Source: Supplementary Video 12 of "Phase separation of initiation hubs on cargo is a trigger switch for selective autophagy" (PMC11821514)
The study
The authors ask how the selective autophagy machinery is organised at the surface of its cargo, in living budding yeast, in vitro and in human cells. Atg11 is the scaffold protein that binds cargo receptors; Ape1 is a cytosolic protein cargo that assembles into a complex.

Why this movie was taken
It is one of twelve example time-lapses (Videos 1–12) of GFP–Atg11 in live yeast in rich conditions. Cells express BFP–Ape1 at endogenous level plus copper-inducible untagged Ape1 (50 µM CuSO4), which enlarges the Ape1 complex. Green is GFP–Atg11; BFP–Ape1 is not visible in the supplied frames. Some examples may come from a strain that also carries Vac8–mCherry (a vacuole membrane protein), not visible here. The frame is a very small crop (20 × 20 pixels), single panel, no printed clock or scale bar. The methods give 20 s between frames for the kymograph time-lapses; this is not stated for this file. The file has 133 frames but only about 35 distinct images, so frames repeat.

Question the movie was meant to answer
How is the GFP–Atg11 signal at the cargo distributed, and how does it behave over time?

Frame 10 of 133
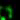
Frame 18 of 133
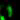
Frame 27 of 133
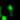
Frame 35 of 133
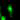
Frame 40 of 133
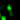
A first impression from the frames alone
A continuous Atg11 band gathers into one compact cluster in a few time steps. Frames: Atg11 forms a curved band with an arm over the dark core (10-15), then a straight band (18), a rounded head with a weak tail (22-27), and a dense cluster with almost no tail (48-52). The head brightens while the tail thins, as expected if mobile Atg11-receptor complexes on a fluid surface coarsen into a denser hub. Earlier notes found that the head gained only about half of what the band lost, so surface flow alone is not enough. Inference: a low-density surface pool is partly drawn into a dense assembly and partly released. This would make a membrane-forming site the outcome of surface clustering rather than of uniform recruitment. Release to the cytosol and movement out of focus are not separated.

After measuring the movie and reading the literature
Atg11 band shrinks to a spot, already published
In one yeast cell, a stripe of the autophagy scaffold Atg11 on its cargo beside the vacuole shrinks to one bright spot within about ten seconds; the authors already show this very moment as "Fusion", and neither they nor this re-analysis can exclude that the cargo simply moved.

Not tested first: no z-stack, visible cargo or photoconversion is available in these files, so whether Atg11 flows along the cargo cannot be decided. What is seen is one event in one cell.

In yeast with an enlarged Ape1 cargo, Atg11 marks the cargo surface. A band beside the vacuole turns into one bright spot: its upper end brightens 1.37-fold (1.18 to 1.67 over ROI choices) and the lower part falls to 0.43. Repeated frames were removed. The file is a crop of Video 11, where the spot lies on the vacuole protein Vac8. Figure labels give 2 s steps, so this takes about 10 s.

Three readings remain. Redistribution along the rim is my preference at 45%: the gain adjoins the loss, in-plane turning is only about 8 degrees, and vacuole sharpness does not jump. A tilt or changed contact has 35%. Vac8 fades at the tail together with Atg11, a distant cluster gains and the upper-left arc loses, and some tail returns at 60 s. A later movement in this recording produces an even larger apparent shift, 0.189 against 0.084. Exchange with the cytosol has 17%: head and tail do not mirror each other step by step.

The earlier view that half the band's signal is released is not supported. Three other recordings fade to 0.83-0.86 over the same interval. Correcting for that turns the deficit into an excess in the main crop (gain/loss 1.08-2.02 over 81 ROIs), but not in a polar ROI (0.76-0.78). The budget settles neither release nor transfer.

Does it repeat? An equally large sector gain appears in 0 of 3 other recordings (0 of 57 overlapping windows), although one of them, Video 7, has an equally large loss. Vacuole-side bands in Videos 7 and 9 stay broad. One positive recording does not support a general rule that bands condense.

The finding is not new. Extended Data Fig. 2d shows this cell at 8 and 10 s, labelled 'Fusion', with the peak rising and the shoulder dropping. The text proposes coalescence at the vacuole contact. Reviewer 3 objected that clusters may merely move, and the authors said the text no longer claims fusion for the videos, while the figure keeps the label. My measurements agree with that caution: the change is real, its cause is open. What is left as new is a set of checks and a weak hint of reversal.

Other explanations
1. Tilt, vertical motion or a changed cargo-vacuole contact, about 35%. For: Vac8 fades at the tail with Atg11; a distant cluster gains and the upper-left arc loses; ring most complete at 4-6 s; tail returns at 60 s; a later cargo movement in the same recording gives a larger apparent redistribution. Reviewer 3 raised movement. Against: small in-plane turn and no loss of vacuole sharpness, though the latter does not measure cargo tilt.
2. Exchange with the cytosol: the tail releases Atg11 and the head binds more, without surface flow, about 17%. For: no step-wise anticorrelation, excess head gain after fade correction, Atg11 recovers within tens of seconds in FRAP. Against: nothing decisive in these files.
3. Codec, display or bleaching artefact, about 3%. Against: duplicates removed, little saturation, and fading cannot brighten the head; codec colour crosstalk could affect the Vac8 reading at the tail.

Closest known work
Nearest: PMC11821514 (opened, source). Same cell, same transition, already shown as Fusion; it lacks the fade-corrected budget, Vac8 reading at the tail, and the late partial return of the tail. Those are checks on the claim, not a new finding. PMC12674472 (opened): the same authors' summary, hubs rearrange toward the vacuole and merge on autophagy induction; here the medium is rich. PMC8664900 (opened, passages only): cargo-clustered Atg11 binds Vac8 by avidity; the passages read do not describe band-to-spot dynamics. PMC13751288 (opened): correction, not about this panel. PMC6687201 (listing only, not opened): receptor-activated Atg11 tethers Atg9 vesicles.

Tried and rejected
Closed mass budget: rejected, outcome depends on ROI and fade correction. My earlier argument that the stable lower-left cluster rules out a focus gain: withdrawn, because after fade correction it rises x1.15. Head-tail step anticorrelation: not found. Simple in-plane rotation: only about 8 degrees. The sector measure as proof of flow: weakened, since later cargo movement in this recording gives 0.189. Equal sector gain in Videos 1, 7, 9: 0 of 57 windows. A 20 s interval: rejected by figure labels. 'Only half arrives, so the rest is released': not supported, fading of that size is general.

